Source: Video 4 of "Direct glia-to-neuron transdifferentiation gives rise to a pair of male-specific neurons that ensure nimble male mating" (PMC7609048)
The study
The authors characterise the PHD neurons, a bilateral pair of sensory neurons in the male tail, and use calcium imaging, muscle silencing and mutants to ask what drives their activity.

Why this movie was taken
It is a control for a muscle-silencing experiment. The male is an unc-51 mutant (a background that makes animals lethargic) treated with 20 mM histamine, but without the histamine-gated chloride channel used to silence muscle in the test animals. It is glued to an agarose pad without anaesthetic, and no stimulus is applied. The same field is shown twice: left, GCaMP6f (brighter when calcium rises); right, RFP (calcium-independent reference). Both are expressed from the oig-8 promoter; a label marks the PHDs. Recorded at 20 fps with a 63x objective, played faster than real time; printed clock 0 to 157 s. No scale bar. The on-screen label says only "unc-51"; histamine treatment comes from the caption.

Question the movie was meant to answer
Does the PHD calcium signal change over time in this control animal and, if so, when and how often?

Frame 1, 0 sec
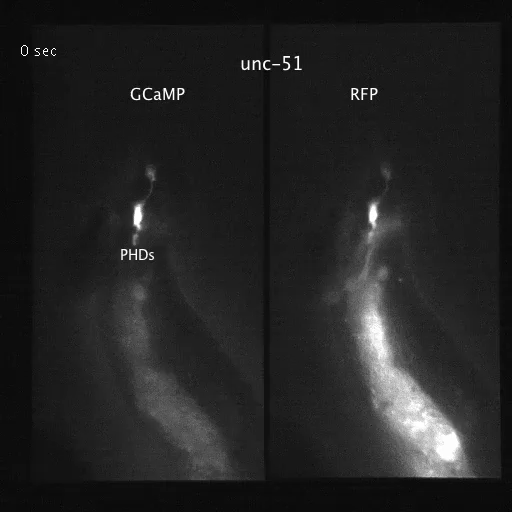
The PHDs are a left-right pair of sensory neurons in the male tail, and this study found that they arise when socket glia of the phasmid sense organ turn into neurons. If muscle contraction activates them, bending or shortening of the tail would deform the cells or their surroundings, open mechanosensitive channels directly or recruit other neurons, and let calcium in, so GCaMP would brighten while RFP would not.

C. elegans is not known to use histamine as a transmitter. Without the introduced chloride channel, the drug should leave muscle excitable, and this male's muscles can still contract within the limits set by unc-51 lethargy and the glue. The movie therefore tests whether the PHDs stay active when muscle is not silenced.

At the start, the labelled PHD region is an intense elongated body, probably one soma or both overlapping, with a fine process reaching a small rounded swelling. That swelling could be part of the neuron or another oig-8-expressing cell. The soma is bright in both GCaMP and RFP, so one frame cannot separate high calcium from strong expression. The broad tube, much stronger in RFP, is probably gut or reproductive tract and serves mainly as a marker of tissue movement.

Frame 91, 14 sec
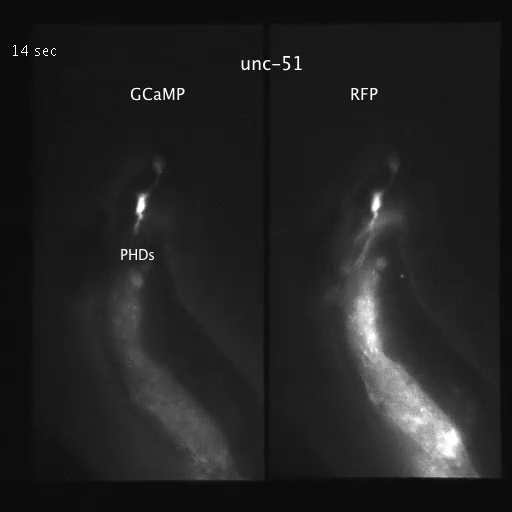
The male's tail begins to move, and the PHDs show no calcium rise; their calcium is probably starting to fall. For about 9 s the tail is nearly still. The tail tip and tube then shift back and forth, and by 14 s the PHDs, their process and the nearby end of the broad tube have moved together toward the tail tip, while the forward end of the tube has moved less. The tube looks slimmer and more sharply bent. This uneven deformation suggests that muscle bent or lengthened the tail against the glued part of the body, as expected if histamine leaves muscle excitable, although passive slippage or recoil is possible.

The PHD soma is saturated in both GCaMP and RFP, so it hides modest changes. The fainter distal swelling is more informative: its GCaMP wavers during the first 12 s and then drops by about a third by 14 s, while its RFP holds. That mismatch fits falling calcium better than tilt or defocus. If muscle drives the PHDs, this first movement did not excite them.

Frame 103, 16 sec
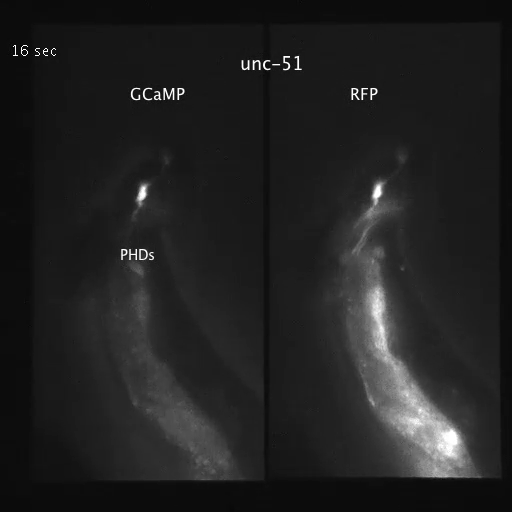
The tail keeps moving slowly toward its tip, and PHD calcium falls as it does so. Over about 2 s the PHD soma shifts farther from the glued body. The process to the rounded swelling swings to a more oblique angle without lengthening, so the tail tip is tilting or bending rather than stretching this process. Such a gradual change fits weak, sustained muscle contraction or relaxation in a lethargic male, although passive recoil remains possible.

In RFP, the bright part of the broad tube narrows toward the inside of the bend while a dimmer part spreads beside it. The tail has probably rolled or its contents shifted, so the slimming noted at 14 s need not mean muscle squeezed the tube.

GCaMP drops by roughly 40% in the distal swelling and also falls in the soma, while RFP falls by a fifth in the swelling and scarcely in the soma. Tilt may contribute, but most of the loss is probably calcium leaving the cytosol. The tailward movement is therefore accompanied by falling rather than rising PHD calcium.

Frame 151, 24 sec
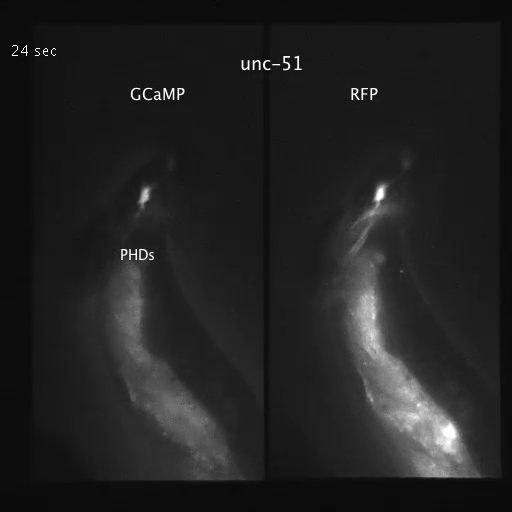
PHD calcium falls to about half its starting signal, then steps up slightly as calcium begins to rise in the broad tube. The fall continues steadily from about 14 s until 24 s: the PHD soma, its distal swelling and the process toward the body all dim in GCaMP, while soma RFP hardly changes. Calcium is probably being cleared faster than it enters, with some bleaching possible, so the early brightness was more than strong expression.

At about 23 to 24 s, GCaMP brightens along the tube without a matching RFP increase. The tube is therefore more than the passive movement marker I took it for. If it is intestine, this could be the start of a calcium wave; in other work, gut calcium makes posterior gut cells release protons that contract posterior body muscle in the defecation cycle (PMC9374441).

At the very end, PHD soma GCaMP gains about 30% within half a second, and its process brightens, with RFP steady. The tail barely moves then, so no visible contraction explains this small rise.

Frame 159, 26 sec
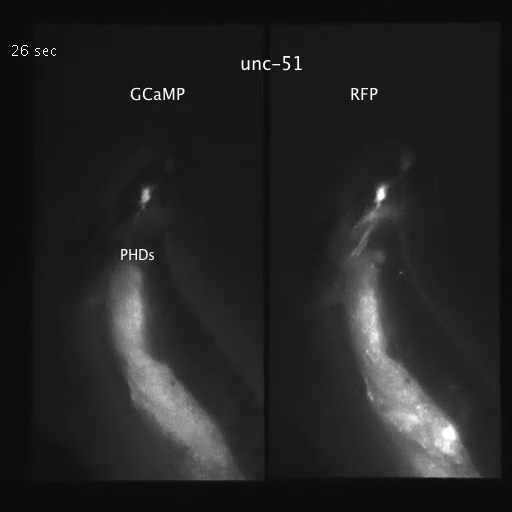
A calcium rise now fills the visible length of the broad tube, while the small PHD rise that began at 24 s fades. The tube's GCaMP climbs steadily over about 2 s without a matching RFP increase, so its cells are probably releasing or admitting calcium rather than moving into focus. The whole visible stretch brightens almost together, with the part nearest the PHDs among the brightest by 26 s, although the most forward part in view lags by about a second.

This strengthens the intestinal interpretation. In other work, IP3 receptors set the timing of the gut calcium cycle, and protons released by the gut open a proton-gated channel that contracts posterior body muscle (PMC9374441). Here the tail has shifted only slightly, so that contraction has not clearly begun.

PHD soma GCaMP holds its small gain for about a second and then drops most of the way back by 26 s, with RFP changing little. The PHDs therefore flickered as gut calcium rose, but they have not been strongly excited; a muscle contraction, if one follows, will be the more telling test.

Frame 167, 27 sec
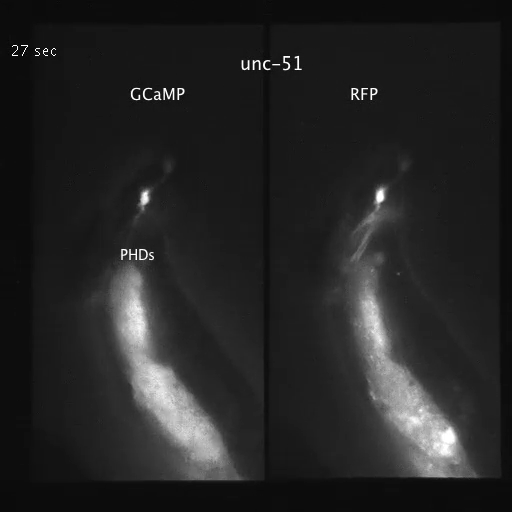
PHD calcium rises clearly, about 3 to 4 s after the broad tube's rise began. GCaMP in the PHD soma climbs by about half and peaks at 27 s; it also strengthens in the adjoining process toward the body and in the distal process and its swelling. RFP in the soma and swelling is steady or slightly weaker, so refocusing does not explain it. Because the swelling brightens with the soma, it is more likely to be part of the PHD, perhaps a dendritic ending, though a co-active neighbour remains possible.

Tube calcium keeps climbing along its visible length without an RFP increase, as expected if gut cells are still releasing stored calcium. The forward tube has only just begun to edge toward the glued body, and the PHD soma has barely moved. Early muscle tension could be exciting the PHDs mechanically, but a shared neural or gut-derived signal is also possible. The faint flicker at 24 to 25 s may have been a first step of the same response.

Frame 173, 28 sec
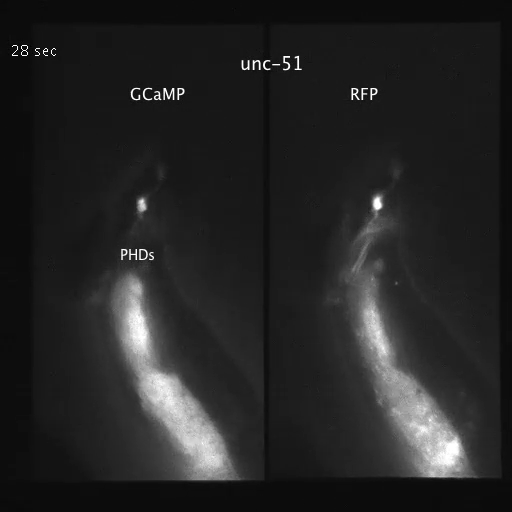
The posterior body is probably contracting, about 4 s after calcium began rising in the broad tube. Over about a second, the PHDs, their distal swelling and the visible tube move together toward the glued body. The forward tube moves farther and slightly earlier than the PHD soma, so the movement is not just a swing of the tail tip. This order and direction fit the posterior contraction of the defecation cycle, with gut protons activating muscle, and further support an intestinal identity. A bend or slip of the tail could look similar.

Tube GCaMP brightens a little further and reaches its peak, without matching RFP, so gut calcium is at its highest as the body shortens.

PHD calcium is already falling: GCaMP weakens in the soma and in the process toward the body, while soma RFP falls less. The rise at 27 s was therefore a short pulse that peaked just before most of the shortening. It may answer the first muscle tension, but it cannot be a response to the full shortening that followed.

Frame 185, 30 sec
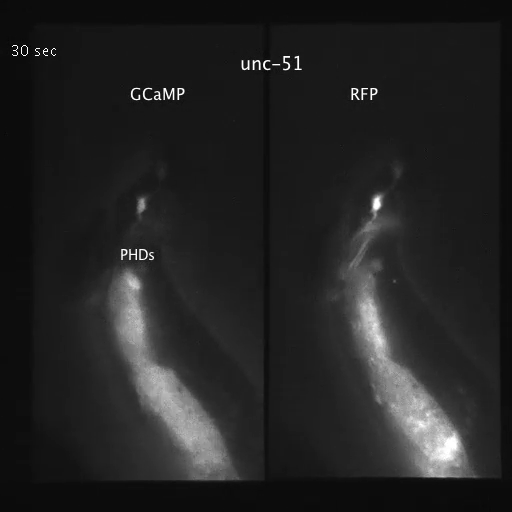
Calcium in the gut-like tube has peaked and is now being cleared, while the posterior body holds its shortening and then starts to let go. GCaMP peaks near 28 s, about 5 s after its rise began, and then falls along the whole visible tube while RFP holds, so this is not defocus. Pumps such as SERCA are probably returning calcium to stores, and a near-synchronous fall suits gap-junction-coupled cells. A small patch at the end nearest the PHDs dims less and stands out without an RFP counterpart; it may be slower to clear or a separate cell.

The PHD soma and the tube travel a little farther toward the glued body, stay there for over a second, and only begin to return by about 30 s. The movement that began at 27 to 28 s was thus a discrete contraction lasting about 3 s, as expected of a posterior body contraction.

PHD calcium keeps falling: soma GCaMP drops by about a quarter while soma RFP stays bright. With GCaMP below saturation, a sizeable rise would be visible, so holding the shortened posture does not keep the PHDs active.

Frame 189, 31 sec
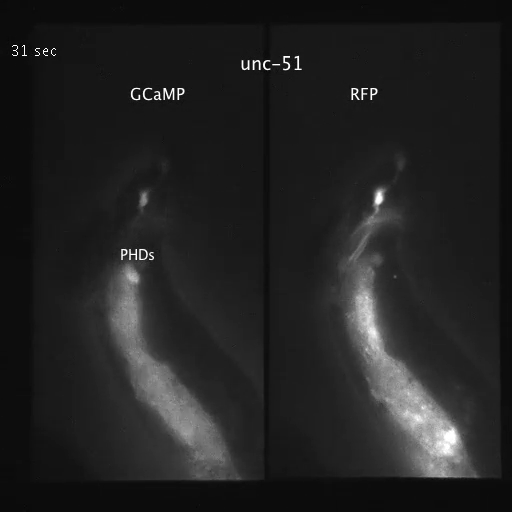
The posterior body is probably relaxing while the gut-like tube keeps clearing calcium. The PHD soma, its distal swelling and the whole visible tube now shift together toward the tail tip, reversing the direction of the 28 s shortening. They move by similar amounts with little stretch between them, so the muscle letting go may lie largely farther forward in the body, although recoil or slippage at the glue could look the same.

Tube GCaMP falls further along its length while RFP stays bright, consistent with continued pumping of calcium out of the cytosol. The small patch at the end nearest the PHDs travels with the tube and still stands out, so it is a real structure attached to or lying beside the gut, either clearing calcium more slowly or a separate cell.

PHD GCaMP stays low or slips slightly against strong soma RFP. This return movement therefore evokes no visible calcium rise so far, though a lagging response remains possible.

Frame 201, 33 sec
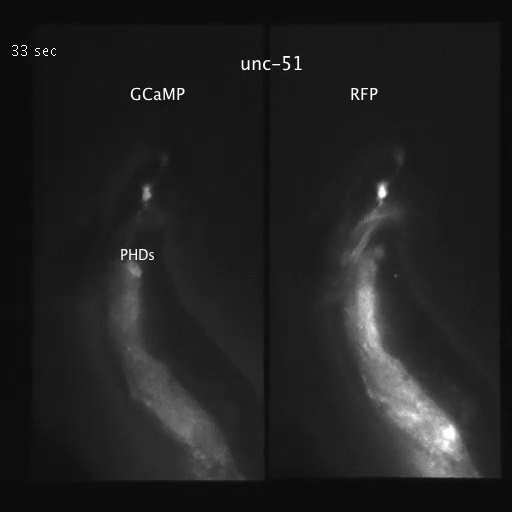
PHD calcium rises briefly as the tail relaxes toward its tip, while the gut-like tube finishes most of its calcium clearance. Near 32 s, PHD soma GCaMP jumps by about 40% in half a second, the process toward the body and the distal swelling brighten with it, and all then fade by 33 s. RFP in the soma and swelling stays flat, so this is probably a real calcium pulse rather than refocusing. It comes during the return stroke after the contraction, when the soma, swelling and tube are moving quickly toward the tail tip, so release or stretch may also excite the PHDs; a delayed response to the contraction is another possibility.

Tube GCaMP falls along its length while RFP stays bright. The stretch nearest the PHDs has become dimmer than the stretch farther forward, although the two were similar at 31 s. If this is intestine, the most posterior cells may be recovering first, though the rise was too nearly synchronous to show that order. The small patch at that end also fades, so it probably takes part in the same calcium cycle.

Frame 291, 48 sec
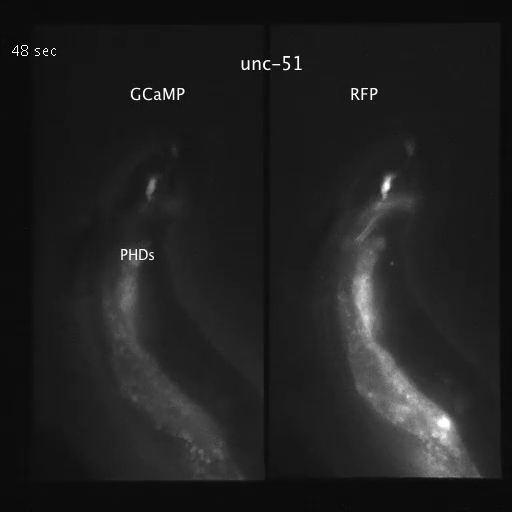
PHD calcium makes a clear, brief rise as the tail bends again. PHD GCaMP first sinks to a low near 40 s, about a fifth of its starting signal. It then takes two small steps, near 42 and 44 s, and nearly doubles by 47 s as the soma, swelling and tube swing quickly toward the tail tip. The distal swelling brightens with the soma, while RFP in both stays level or falls slightly, so refocusing does not explain it. By 48 s a good part of the gain has gone although the tail stays displaced. The PHDs thus respond to the movement rather than to the new position, as a rapidly adapting mechanosensor would, though a neural command to muscle that also reaches the PHDs would look the same.

The tube's RFP narrows along the inside of the bend, as at 16 s, so the tail has probably rolled through muscle action or recoil.

The gut-like tube completes its calcium clearance, mostly by 35 s and slowly until about 40 s, while RFP holds. No second full spike follows. The defecation cycle runs at about 45 s in healthy worms (PMC9120479), so another would be due near 70 s, perhaps later in this mutant. The PHD rise near 47 s therefore needs no gut spike.

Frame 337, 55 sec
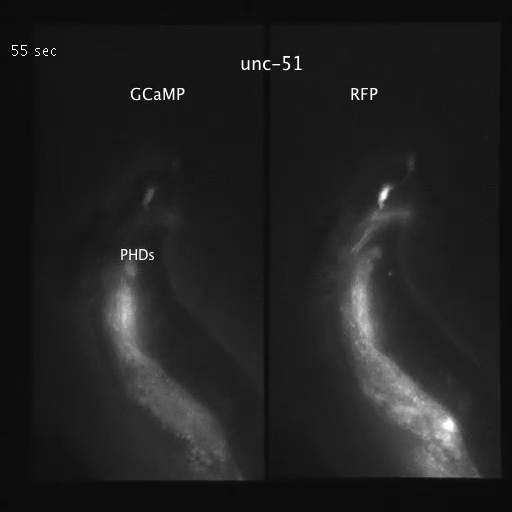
The gut-like tube is starting a second calcium rise, and this time the stretch nearest the PHDs leads. Tube GCaMP shows a small posterior bump near 50 s and then climbs steeply from about 53 s in that posterior stretch and much less farther forward, without a matching RFP increase. This posterior lead fits the intestinal defecation wave known from other work, in which the hindmost gut cells release stored calcium first and gap junctions carry the signal forward. It comes about 30 s after the first onset, sooner than I forecast, and it is not yet clear whether it will become a full spike.

From about 51 s, the soma, swelling and posterior tube creep toward the body. Because this begins before the steep rise, recoil from the 48 s swing is likelier than spike-driven contraction.

PHD soma GCaMP decays to its low level over about 5 s while RFP stays bright, so the pulse near 47 s was transient. The PHDs are quiet as the new gut rise begins.

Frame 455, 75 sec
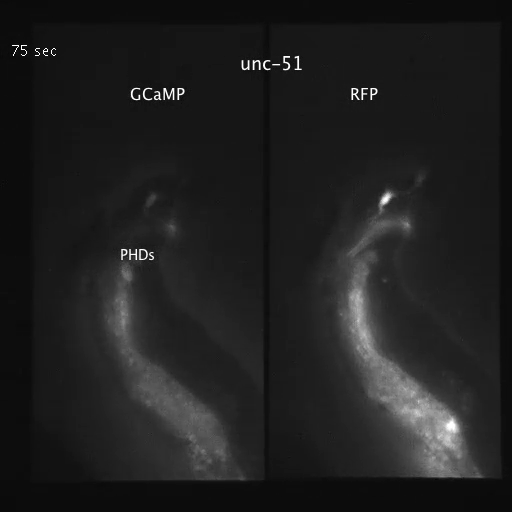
The second gut-like calcium rise stays local and weak, and the PHDs do not respond to it. The tube stretch nearest the PHDs loses most of its GCaMP gain by 59 s, partly recovers at 62 s, then dims. The forward stretch brightens modestly around 65 to 69 s, and both are low by 72 to 75 s while RFP stays bright. The posterior cells probably released calcium without recruiting a full forward wave, so my 55 s reading of a second defecation-type spike was too confident.

The tail tip curls slightly: the swelling moves toward the body more than the soma does, consistent with mild muscle contraction or recoil. PHD soma GCaMP nevertheless sinks further against strong RFP, so neither this bend nor the gut event activates the neurons visibly.

A spot at the tip of the curved band between PHDs and tube, possibly hindgut or copulatory tissue, brightens in both channels by 75 s, so it more likely entered focus than gained calcium.

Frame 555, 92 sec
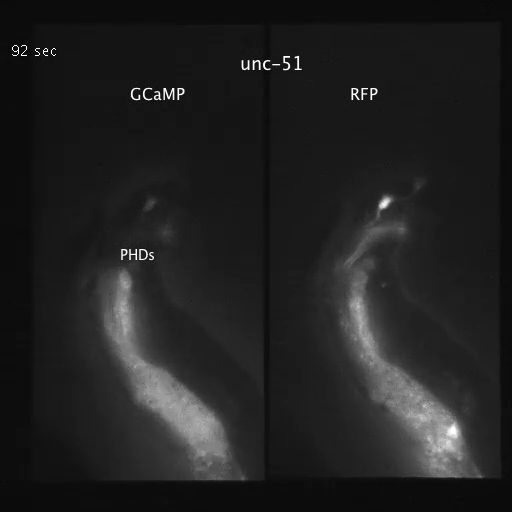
The gut-like tube sends two calcium waves forward, the second still growing. From about 76 s the stretch nearest the PHDs brightens in GCaMP, peaks by 78 s, and hands on to the forward stretch, which peaks near 80 s; both have faded by 83 s. The posterior stretch rises again from about 86 s, is strong at 89 s, and by 92 s the forward stretch has become bright while the posterior has dimmed. RFP does not match either wave. This order fits posterior gut cells releasing stored calcium first and gap junctions recruiting cells ahead, strengthening the intestinal identity. With the partial rises from 54 s on, the gut now fires every 7 to 12 s or so, weakly, rather than in well-separated full cycles.

During the first wave the tail swings quickly toward its tip near 78 s and is back by 83 s, opposite in direction to the shortening at 28 s. By 92 s the PHDs and tube have moved slightly toward the body, perhaps early posterior contraction.

PHD soma GCaMP stays flat and low against bright RFP throughout. A quick tailward swing is therefore not always enough to excite the neurons, and neither are these partial gut waves.

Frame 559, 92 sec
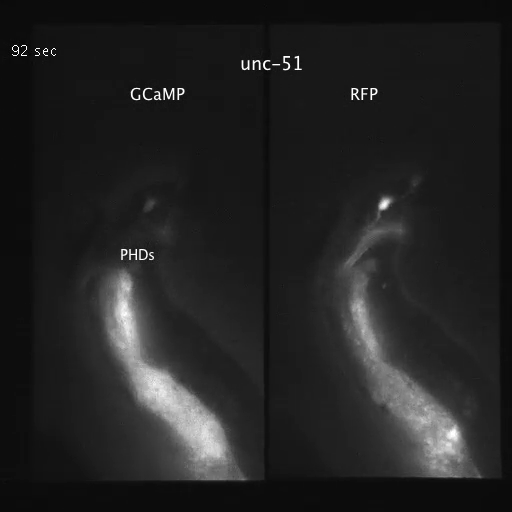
The gut-like tube is surging again in calcium, in under a second and along most of its visible length. GCaMP climbs steeply in both the forward and posterior stretches while RFP is steady or slightly weaker, so this is calcium rather than refocusing. Probably IP3 receptors are opening in a self-reinforcing way across gap-junction-coupled cells. The most forward part in view begins dim behind a sharp edge and then brightens but still lags, as expected if that edge is a boundary between gut cells and the signal is crossing it.

The posterior stretch had dimmed just before and now rises with the rest, so the single forward-moving wave I described was too simple. Those cells may release calcium twice, or be re-excited by their neighbours.

The distal swelling shifts slightly toward the PHD soma, which barely moves, so no strong contraction has begun. PHD soma GCaMP stays low against bright RFP: even this large gut rise evokes no immediate PHD response.

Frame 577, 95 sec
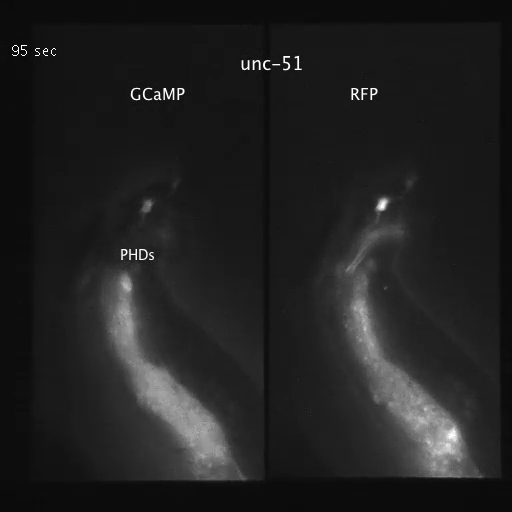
PHD calcium doubles as the posterior body contracts and the gut-like tube passes its calcium peak. PHD soma GCaMP steps up abruptly near 93 s, holds, and steps again at 95 s; the distal swelling and the start of the process toward the body emerge from background with it. RFP stays level in both soma and swelling, so refocusing is a poor explanation.

The soma, swelling, curved band and tube all move toward the body from about 92 to 94 s and hold there, the swelling slightly more than the soma. This resembles the contraction at 28 s, and the PHD rise again comes as gut calcium nears its peak and shortening begins. Mechanosensitive channels opened by the contraction are a likely trigger, although a shared neural or gut-derived signal remains possible. The partial gut rises since 54 s brought neither a contraction of this kind nor a PHD response, which favours the muscle.

Tube GCaMP peaks along its whole length near 93 s, about 65 s after the first full spike, and then falls while RFP holds, as calcium is pumped away. The patch nearest the PHDs again stands out, as at 30 s, so its slower dimming is repeatable.

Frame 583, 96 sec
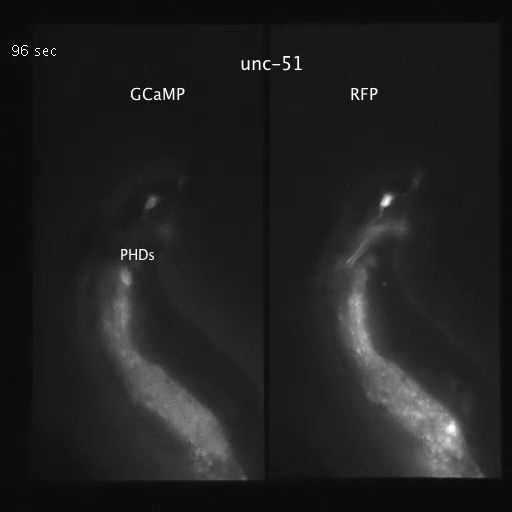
PHD calcium begins to fall as the posterior body relaxes. Over about a second, soma GCaMP drops by about a seventh and the process toward the body fades, while RFP in the soma and swelling holds. The decline is gradual, as expected when entry has stopped and calcium is being cleared.

The PHDs, curved band and tube all shift back toward the tail tip, ending a contraction that lasted about 3 to 4 s, much like the one at 28 s. The swelling moves slightly farther than the soma, as if the tail tip is uncurling. The PHD rise thus came with shortening and its decay with release, which is what a contraction-sensitive neuron would do. The rise at 32 s came during a return movement like this one, but no such second pulse appears here so far.

Tube GCaMP keeps falling along its length while RFP holds or, inside the bend, brightens, so gut-like cells are still clearing calcium. The posterior patch fades too, but still stands out.

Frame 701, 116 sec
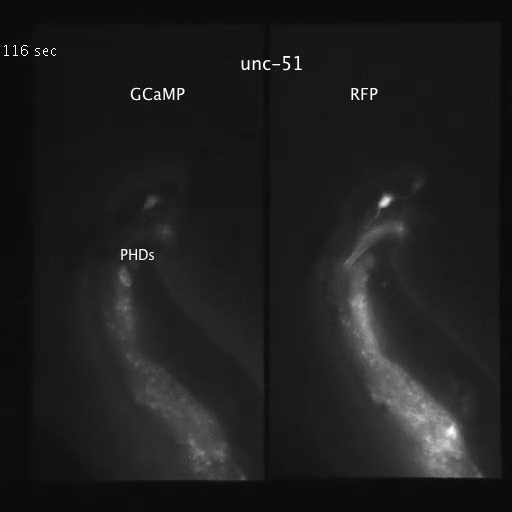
The gut-like tube finishes clearing calcium, and the PHDs return to rest. Tube GCaMP loses most of its gain by about 98 s and then declines slowly while RFP holds, so pumps are probably returning the cytosol to resting calcium. The stretch nearest the PHDs shows one small further rise near 102 s. As the diffuse signal fades, small fixed speckles stand out, especially in the most forward part. They are probably autofluorescent gut granules, which would support an intestinal identity and mean that not all the remaining signal reports calcium. The oval patch nearest the PHDs also persists, so slow calcium clearance, as I proposed at 95 s, is no longer its best explanation; autofluorescence or a separate cell fits better.

PHD soma GCaMP decays over about 5 s to a level slightly above that before the 93 s pulse, against steady RFP. The tail shifts toward its tip near 102 s and returns by about 106 s, with at most a slight PHD increase, so this weaker movement does not clearly activate the neurons. The two full gut spikes were about 65 s apart, so no further one is expected yet.

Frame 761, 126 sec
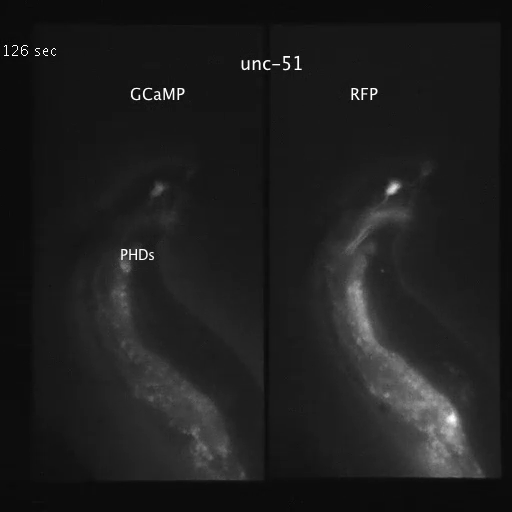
PHD calcium doubles as the tail lengthens or slips toward its tip. Most of the shift occurs between 118 and 120 s, then partly reverses by 123 s. By 126 s, the PHD soma and the forward part of the gut-like tube have moved by similar amounts, so the muscle responsible may lie farther forward, although glue slippage is possible. At 119 s the tube's RFP also narrows along the inside of the bend, suggesting another roll.

PHD soma GCaMP climbs in two steps to a peak at 120 s and then decays over about 5 s to a little above its 116 s level, while soma RFP, no longer saturated, stays nearly level. Tilt or refocusing is therefore a poor explanation. The same pairing of a quick tailward movement with a PHD pulse occurred near 32 and 47 s, which supports mechanical activation, though the swing at 78 s brought none.

Tube GCaMP stays low, so this PHD response, like that near 47 s, needs no visible gut spike.

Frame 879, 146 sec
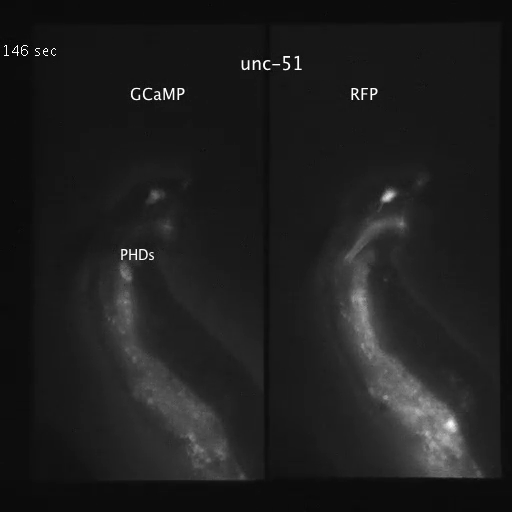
The posterior body shortens or recoils toward the glued region, and the PHDs show no sustained calcium response. Most of the movement occurs by about 133 s, then the tail holds almost still. The PHD soma, curved band and tube travel by similar amounts while the distal swelling moves farther, so the tail tip also curls slightly. This reverses the tailward shift near 119 s, as expected from mild muscle contraction or elastic return.

PHD soma GCaMP stays modest. The soma becomes more two-lobed, and its process toward the body fades in RFP, so the cells have probably tilted; the lobes may be the left and right somata. If PHDs sense deformation, this movement was too slow or of the wrong kind.

The gut-like tube produces no full calcium spike, more than 50 s after the last one. By 146 s its GCaMP is slightly more diffuse, especially near the PHDs, while RFP there weakens. This may be a small cytosolic calcium rise, but a focus change could contribute.

